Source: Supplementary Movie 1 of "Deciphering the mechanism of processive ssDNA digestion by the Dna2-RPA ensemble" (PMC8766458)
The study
The authors use purified budding yeast proteins, single-molecule imaging and yeast genetics to ask how the nuclease Dna2 works with the single-stranded DNA (ssDNA) binding protein RPA.

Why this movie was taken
It follows one quantum-dot-labelled Dna2 (apparently wild type) on one ssDNA molecule in a DNA Curtains flowcell; no cells are filmed. The DNA is tethered to the surface by biotin, has a free 5' end, and is stretched by buffer flow (1.0 ml/min). Green is RPA-GFP coating the ssDNA; Dna2 carries an anti-FLAG quantum dot (QD705), shown in magenta in the paper's figures; its colour in this file is not stated. Two-colour TIRF, 30 °C, 100-ms exposures at 5-s intervals according to the methods; no clock is printed. The camera scale is 267 nm per pixel, if the 6 by 21 pixel frame is unscaled. Salt concentration (50 or 150 mM NaCl) and which end of the frame is the tether are not stated.

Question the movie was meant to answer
How do the Dna2 signal and the RPA-coated ssDNA behave over time?

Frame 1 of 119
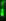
A single ssDNA molecule is held at one end by biotin and stretched by flow, leaving its 5' end free. RPA, the heterotrimeric ssDNA-binding protein, coats it, so RPA-GFP reports where ssDNA is present and covered. In cells this filament protects ssDNA exposed during replication and repair. Dna2, a nuclease with a 5'-to-3' helicase motor, cuts long Okazaki flaps and resected 5' strands. In other work, ssDNA threads from its 5' end through a tunnel in Dna2 to reach the nuclease site, and RPA promotes 5' cutting while restraining 3' cutting. Dna2 must therefore get past a tightly bound coat that also guides it. The movie tests whether Dna2 stays put, diffuses or travels directionally, and whether RPA is lost as it does so.

At the start the RPA coat is in place but uneven: a bright stretch of roughly 2 µm (if unscaled) ends sharply on one side, with weaker signal continuing beyond the other. That could reflect uneven extension, compaction or a neighbouring molecule. Paler signal at the sharp edge may be Dna2's quantum dot overlapping RPA, but similar faint patches lie elsewhere, so I cannot yet place Dna2. One frame shows neither motion nor cutting, and the 5' end remains unidentified.

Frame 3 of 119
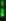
The RPA-ssDNA filament holds steady over these 10 s or so, with no sign of Dna2 clearing the coat. RPA-GFP keeps the same bright stretch and weaker continuation, as expected for a protein that binds ssDNA tightly. Exchange with any free RPA would not show, because incoming molecules would replace those lost.

The paler signal at the sharp edge reached about one camera pixel (roughly 0.3 µm, if unscaled) further out in frame 2 and largely returned by frame 3. A shift that reverses in one interval is not evidence of translocation or cutting. If this is the free end, thermal fluctuation of the flow-stretched strand could produce it, as could quantum-dot blinking or noise at this pixel size. Its presence in all three frames makes this edge a somewhat better candidate for Dna2, but similar pale patches persist elsewhere along the filament, so the assignment remains tentative. Directional movement would need a displacement that accumulates over many frames.

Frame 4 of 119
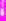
Labelled Dna2 is probably just arriving in the flowcell. Within one 5-s interval, the channel I take to be the quantum dot rises across the whole field, as strongly beside the ssDNA as on it. Bound Dna2 would appear as a spot on the strand, so a uniform rise fits a plug of free Dna2-quantum dots carried past by flow, many per pixel and moving during the exposure. A change in illumination or display scaling could look the same; the next frames should distinguish them if the signal washes out and leaves a spot.

RPA-GFP remains on the ssDNA, with its bright stretch and sharp edge essentially where they were, so the arrival has not visibly stripped or shortened the filament. Any Dna2 binding now would be hidden by the glare. My earlier candidate for Dna2 at the sharp edge now looks doubtful, because the protein may not yet have been present.

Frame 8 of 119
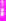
The RPA-ssDNA filament stays extended and coated over these 20 s or so, and the movie shows no visible Dna2 movement or RPA clearance. The bright RPA-GFP stretch keeps both its sharp edge and its length. The dip dividing this stretch into two is deeper now, but it was already present in frame 4 and shallower in frames 5 and 6, so it is more likely noise or strand fluctuation than a gap opened by Dna2.

The presumed quantum-dot signal still covers the field, beside the strand as well as on it, and no discrete Dna2 spot emerges. This weakens my account of a passing plug. At 1 ml/min, about 0.3 ml would have flowed by in this time, and the steady filament gives no sign that flow has stopped. A sustained supply of free Dna2 remains possible, but changed illumination or display scaling now seems at least as likely. With that channel near saturation, bound Dna2 could be hidden.

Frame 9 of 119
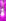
Dna2 may be coming into view at the sharp edge of the RPA-coated stretch. The presumed quantum-dot signal beside the strand has become dimmer and patchier, and the edge now stands out with a broad excess of that signal just around and beyond the RPA. This revives the edge as a candidate site for Dna2, as in the first frames. A protein loaded at the free 5' end could sit there if this is that end, but one frame is weak evidence, and other patches of similar signal lie along the upper strand.

RPA shows no sign of being cleared: the bright stretch keeps its length and its edge stays within about a pixel of where it was. The dip within it still carries RPA-GFP while the other channel is weak there, which argues further against a gap opened by Dna2. The partial fading of the haze suits either washout of free Dna2 or a display change; persistence of the edge signal would favour bound protein.

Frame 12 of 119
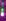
Labelled Dna2 is now most probably bound at the sharp edge of the RPA-coated stretch. Over these 15 s the presumed quantum-dot haze beside the strand falls by about half, yet the edge keeps a strong signal in both channels in every frame, as expected if free Dna2 washes away and a bound molecule stays. The inner RPA-GFP spot ends with much less quantum-dot signal than the edge, so RPA-GFP bleed-through alone is a less likely explanation, though the edge is also brighter in RPA. The smooth fading makes washout more plausible, but an illumination or display change remains possible.

Dna2 shows no net travel: the edge signal reaches slightly outward in frame 10 and then returns, as strand fluctuation would allow. At the opposite, far limit, the weak RPA-GFP on the strand line drops by nearly half between frames 9 and 10, almost to the level beside it, and does not recover by frame 12. That is far from the Dna2 spot, so a neighbouring molecule shifting or losing RPA there is a better guess than clearance by this Dna2. RPA still coats the bright stretch up to the sharp edge, which could be the free 5' end or the tethered end.

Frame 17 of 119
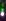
Labelled Dna2 now stands out as a stable complex at the sharp end of the RPA-ssDNA. Over these 25 s the quantum-dot haze falls to near background, and quantum-dot signal along the upper strand fades with it, but the end spot stays bright in every frame. The earlier upper patches were therefore probably mostly haze, while Dna2 is held at the end. Washout of free protein is the simplest explanation, though a gradual display change could also darken the background.

Dna2 makes no net progress: the spot's centre and outline waver by about a pixel or less without accumulating in one direction. RPA-GFP remains strong at the spot and on the adjoining inner stretch, so RPA and Dna2 appear to share this end, with no resolved clearance or shortening. Dna2 is probably paused or loaded but not yet translocating. Movement below a pixel, which could still span hundreds of nucleotides, would be missed, and the 5' end remains unidentified.

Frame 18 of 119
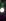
Labelled Dna2 and the RPA-coated end have moved inward together, the first clear displacement in the movie. Within one 5-s interval the joint spot shifts about 3.9 camera pixels (roughly 1 µm, if unscaled) to where the inner RPA spot was, leaving the outer stretch almost without RPA-GFP or quantum-dot signal. The far limit of weak RPA-GFP barely moves, so the strand seems shortened from this end rather than drifting as a whole. That makes this more likely the free 5' end.

The RPA has been carried in rather than shed: RPA-GFP summed over the whole strand does not fall, even though the brightest pixels are clipped. That speaks against release of a large RPA-coated piece and favours recoil or compaction, as when flow falters or the strand sticks; the spot's sideways spread suits a slack, moving end. Dna2 could still have reeled DNA in or pushed RPA ahead. However, a micrometre of stretched ssDNA is probably thousands of nucleotides, and Pif1, another 5'-to-3' motor, averages about 350 nt/s on RPA-ssDNA (PMC10279920), so one 5-s run would be fast. Return outward would favour recoil; continued inward movement would favour translocation.

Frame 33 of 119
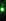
The RPA-ssDNA stays short and Dna2 does not continue its fast inward run. The joint spot springs partly back outward in frame 19, by about 0.6 camera pixel, then retreats inward again by frame 20; its outer edge ends about one pixel (0.27 µm, if unscaled) further in than at frame 18 and then holds. The rest of the outer stretch stays dark over these 75 s, which argues against brief recoil from faltering flow. Lasting compaction, sticking to the surface or a strand cut by Dna2 or broken by flow would each fit, while steady translocation is not supported.

Most of the RPA is still on the strand: summed RPA-GFP settles about 15% below its level before the jump, an upper estimate of loss because the spot is clipped, while the bright stretch is only about half its former length. RPA is therefore mostly packed into the end, favouring compaction over loss of a large piece.

Dna2's presumed quantum-dot signal weakens relative to RPA-GFP from about frame 25 and stays weaker. Dna2 may have dissociated, leaving RPA-coated ssDNA behind, but quantum-dot dimming or a scaling change could look the same, and the pale core may be residual Dna2.

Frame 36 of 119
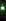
Dna2 has probably stayed on the ssDNA and moved inward again with its RPA-coated end. The joint spot holds in frame 34, stretches slightly inward in frame 35 and lies about 1.3 camera pixels further in by frame 36 (about 0.35 µm, if unscaled). The weak RPA-GFP patch further along the strand stays nearly still, so the gap to it narrows and drift of the whole strand is unlikely. Translocation of Dna2 from the free end, with or without cutting, would fit, but so would further compaction; a shift this small must persist to count.

The presumed quantum-dot signal strengthens again by frame 36, so my suggestion that Dna2 had left now looks less likely than quantum-dot dimming, although a new Dna2 or a scaling change is possible. The centres of the quantum-dot and RPA-GFP spots coincide to within about 0.1 camera pixel (roughly 0.03 µm, if unscaled). Dna2 therefore sits within the bright RPA, with no resolved lead over it or trail of RPA-coated DNA behind it.

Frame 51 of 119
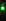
Dna2 shows no further inward travel over these 75 s or so, while the RPA-coated end stays where the last step left it. The joint spot keeps its position to within about half a camera pixel, with only a brief outward bulge around frame 43, and the gap to the weaker RPA-GFP patch does not shrink steadily. The small step has therefore persisted, but step-and-hold fits a paused Dna2, one held at an obstacle, or a compacted or surface-stuck strand at least as well as continuous translocation.

Dna2's presumed quantum-dot signal is weaker again by frame 39 and stays mostly low, so the brightening at frame 36 was short-lived. Quantum-dot blinking on a bound Dna2 could explain this, as could brief rebinding. The pale core alone cannot prove that Dna2 remains, because the weak patch is about as pale for its RPA-GFP. The core stays centred on the RPA-GFP spot, so neither protein visibly leads. RPA-GFP stays bright, with no resolved further clearance.

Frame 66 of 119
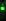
Dna2 most likely remains bound to the RPA-coated end but is not travelling at a resolvable rate. Over these 75 s the joint spot keeps its centre and inner boundary to within about half a camera pixel, and its gap to the weaker RPA-GFP patch does not close, so this hold has now lasted about 150 s. A paused or obstructed Dna2 would fit, as would a compacted or surface-stuck strand.

Dna2's presumed quantum-dot signal rises strongly from frame 54 to 57, is moderate in most of frames 58 to 63, strong again in frames 64 and 65, and low by frame 66. Such repeated recovery at one place favours a blinking quantum dot on retained Dna2 over permanent departure, although rebinding or display changes remain possible. In a few of the brightest frames its centre lies inward of RPA's, but by no more than about 0.1 µm, which clipping of the RPA signal or a slight misalignment between channels could produce, so Dna2 ahead of a trailing RPA-coated stretch is not shown. RPA-GFP stays bright, without resolved clearance.

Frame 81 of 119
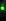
Dna2 most likely stays bound to the RPA-coated end without travelling at a resolvable rate, extending this hold to about 225 s. The joint spot wavers by less than about half a camera pixel, its gap to the weaker RPA-GFP patch does not close, and the outer stretch regains no RPA.

Dna2's presumed quantum-dot signal is moderately strong in frames 69 and 76, weaker in frame 73 and low by frame 79, each time within the same spot. This adds support for a blinking dot on retained Dna2, although rebinding or display changes remain possible. The signal shows no consistent side: it is centred on the RPA in frame 69 and slightly outward of it in frame 76, so neither protein can be said to lead.

RPA stays bright where Dna2 sits, so simple clearance of all RPA there is unlikely. Compacted RPA-ssDNA held at this end is a plausible guess; RPA pushed ahead of a now-stalled Dna2 is another. Travel below a pixel would still be missed.

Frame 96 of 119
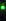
Dna2 and its RPA-coated end have crept inward again, ending a hold of about 235 s. The joint spot stays put through frame 83; its inner boundary extends inward in frame 84, the outer boundary follows by frame 87, and the centre then stays about 0.85 camera pixel further in (roughly 0.23 µm, if unscaled) through frame 96. That lasting offset is several times the frame-to-frame scatter during the hold.

The end therefore shortened over about 20 s instead of in one jump, which slow, interrupted Dna2 travel would fit and a permanently stuck end would not. The weak RPA-GFP patch also wavers, so gradual strand relaxation or slight drift could contribute, and cutting cannot be distinguished from compaction.

Dna2's presumed quantum-dot signal is strong in frame 82, moderate from 83 to 88, very low in frame 89 and strong again in frame 94, consistent with more blinking. RPA stays bright at the spot and the whole-strand RPA-GFP does not fall, so RPA appears to move inward with Dna2, with no resolved clearance.

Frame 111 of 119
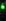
Dna2 and its RPA-coated end hold for most of this interval and then may creep slightly further inward. The joint spot flickers about one mean position through frame 108, including inward excursions in frames 104 and 106 that reverse by frames 105 and 107. From frame 109 to 111 it stays near the inner limit of that range, about 0.4 camera pixel further in than its mean (roughly 0.1 µm, if unscaled), and the dark gap to the weak RPA-GFP patch is partly filled.

A shift this small, held for only three frames, is weak evidence for travel. Slow, interrupted inward movement of Dna2, drawing ssDNA in or cutting as it goes, would fit, as would gradual compaction or strand fluctuation.

Dna2's presumed quantum-dot signal peaks in frames 102 and 103, is low in frames 104, 105 and 107, recovers in frames 108 to 110 and is weaker by frame 111, consistent with a blinking dot on retained Dna2. RPA stays bright at the spot, so no clearance is resolved there.

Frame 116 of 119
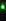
Dna2 and its RPA-coated end make no further lasting advance over these 25 s. The joint spot reaches inward by about one camera pixel in frame 114 (roughly 0.25 µm, if unscaled), falls back outward in frame 115 and is at its frame 111 position by frame 116, as thermal fluctuation of a tethered strand, or noise, could produce. The dark gap to the weaker RPA-GFP patch partly reopens in frame 115 and fills again in frame 116, so it follows these excursions and does not mark progress. The small creep seen by frame 111 is within reach of the same fluctuation.

Dna2's presumed quantum-dot signal is strong in frame 113, lower in frame 114 and only slightly higher in frames 115 and 116, again within the spot, consistent with a blinking dot on retained Dna2. The weak RPA-GFP patch shows no loss by frame 116, and RPA stays bright where Dna2 sits, so a paused Dna2 on compacted RPA-ssDNA remains plausible.

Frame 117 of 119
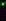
The RPA-ssDNA has lost more than half its RPA at once and its end has jumped inward, the largest displacement since frame 18. Within one 5-s interval the joint spot moves about 2.7 camera pixels (roughly 0.7 µm, if unscaled), its former site goes nearly dark, and summed RPA-GFP falls by about 60%. The first jump kept its RPA on the strand; this one did not. The presumed quantum-dot signal falls by about half along with RPA-GFP, so its ratio rises only slightly and Dna2's survival at the new spot is not independently shown.

Dna2 cutting the strand, or flow breaking it, could release the outer RPA-coated DNA and let the remainder recoil; spontaneous breakage of tethered ssDNA is known in this type of assay (PMC3912175). Rapid translocation seems less likely at this speed. The new spot lies where the weak inner RPA patch was, so the old complex may have left entirely and exposed that patch. Against this, the site has gained both RPA-GFP and quantum-dot signal, as if some of the complex arrived, although recoil could also brighten the patch. The permanently surface-stuck end I had kept open is now unlikely.

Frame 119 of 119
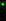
The shortened RPA-ssDNA end, possibly still carrying Dna2, stays where the jump left it. Over these last 10 s the spot keeps its centre to within about a quarter of a camera pixel, and its former site regains no clear spot, so the shortening has persisted, if only briefly. That argues against a momentary fluctuation. Because the lost RPA does not return either, cutting by Dna2 or breakage under flow fits better than compaction alone.

RPA-GFP still marks this end at an almost constant level, so no further RPA loss is resolved. Dna2's presumed quantum-dot signal falls slightly relative to RPA-GFP, to about its ratio before the jump; blinking remains likely, but departure cannot be excluded.

Across the movie, the end moves inward in two large jumps separated by long holds and small shifts. The first jump gathers RPA into the end, whereas the second loses it. Dna2-driven shortening is plausible, but smooth translocation is not shown, and the final spot could still be the former inner RPA patch.

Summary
Purified Dna2 acts on RPA-coated ssDNA; elsewhere, ssDNA is known to thread through Dna2 from a 5' end to its nuclease site (PMC4716839). RPA-GFP initially marks a bright outer stretch about 2 µm long, with weaker signal further along. The presumed quantum-dot signal floods the field from about 15 s and fades by 80 s, leaving a spot at the stretch's outer end, most probably bound Dna2 (a display change could also explain the fading).

By 85 s Dna2 and the RPA-coated end have moved about 1 µm inward together; after a small rebound at 90 s the outer stretch stays dark. Most RPA-GFP stays on the strand, packed into the end. A step of about 0.35 µm by 175 s is followed by a hold to about 410 s, then a lasting creep of about 0.23 µm and smaller, uncertain shifts. Between 575 and 580 s the spot jumps inward by about 0.7 µm and the strand loses about 60% of its RPA-GFP; both persist to 590 s. The spot's net displacement is roughly 2.6 µm if unscaled. Dna2-driven shortening is plausible, but breakage or compaction could contribute.

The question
The movie answers the question partly. Dna2 and RPA-GFP colocalise at one end (frames 12 to 17), and that end moves inward without lasting return (compare frames 17, 18, 36, 96 and 119). The DNA left outside goes dark, but mostly because its RPA moves inward: whole-strand RPA-GFP stays at roughly 80% of its level before the first jump until frame 116, with clipping and bleaching making this a rough lower estimate. Clear loss comes only at frame 117. Shortening is thus visible, but steady RPA removal in step with Dna2 travel is not.

Movement is in jumps, holds and one slow creep, so smooth translocation is not shown. Without a DNA label, no-Dna2 or nuclease-dead comparison, or known 5' end, reeling in, cutting, breakage and compaction cannot be separated. The last spot may also be the former inner RPA patch, and its quantum-dot signal does not prove that Dna2 remains.

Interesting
Dna2 stays at the end for at least 25 s before the first jump (frames 12 to 17), and later holds for over 200 s. Loading may precede engagement, and travel may pause at obstacles or structured DNA. I am moderately sure of the holds, less of their cause. Faster imaging, varied ATP, and nuclease-dead and helicase-dead Dna2 would test this.

The two large jumps differ. The first keeps nearly all RPA-GFP on the strand, as recoil, compaction or RPA pushed ahead of Dna2 would; the last loses more than half, as cutting or breakage of a compacted end would. I am fairly sure of the contrast, unsure of the mechanism. Unclipped, calibrated RPA-GFP intensity plus an internal DNA label would separate these.

Dna2 and RPA share the same centre, to within about 0.03 µm on average over frames 36 to 116, so there is no good evidence that Dna2 leads or trails its RPA. The presumed quantum-dot signal rises and falls repeatedly there, which suggests blinking on a retained Dna2; in the dim phases its presence is inferred. Photobleaching steps or a second label on Dna2 would test retention.

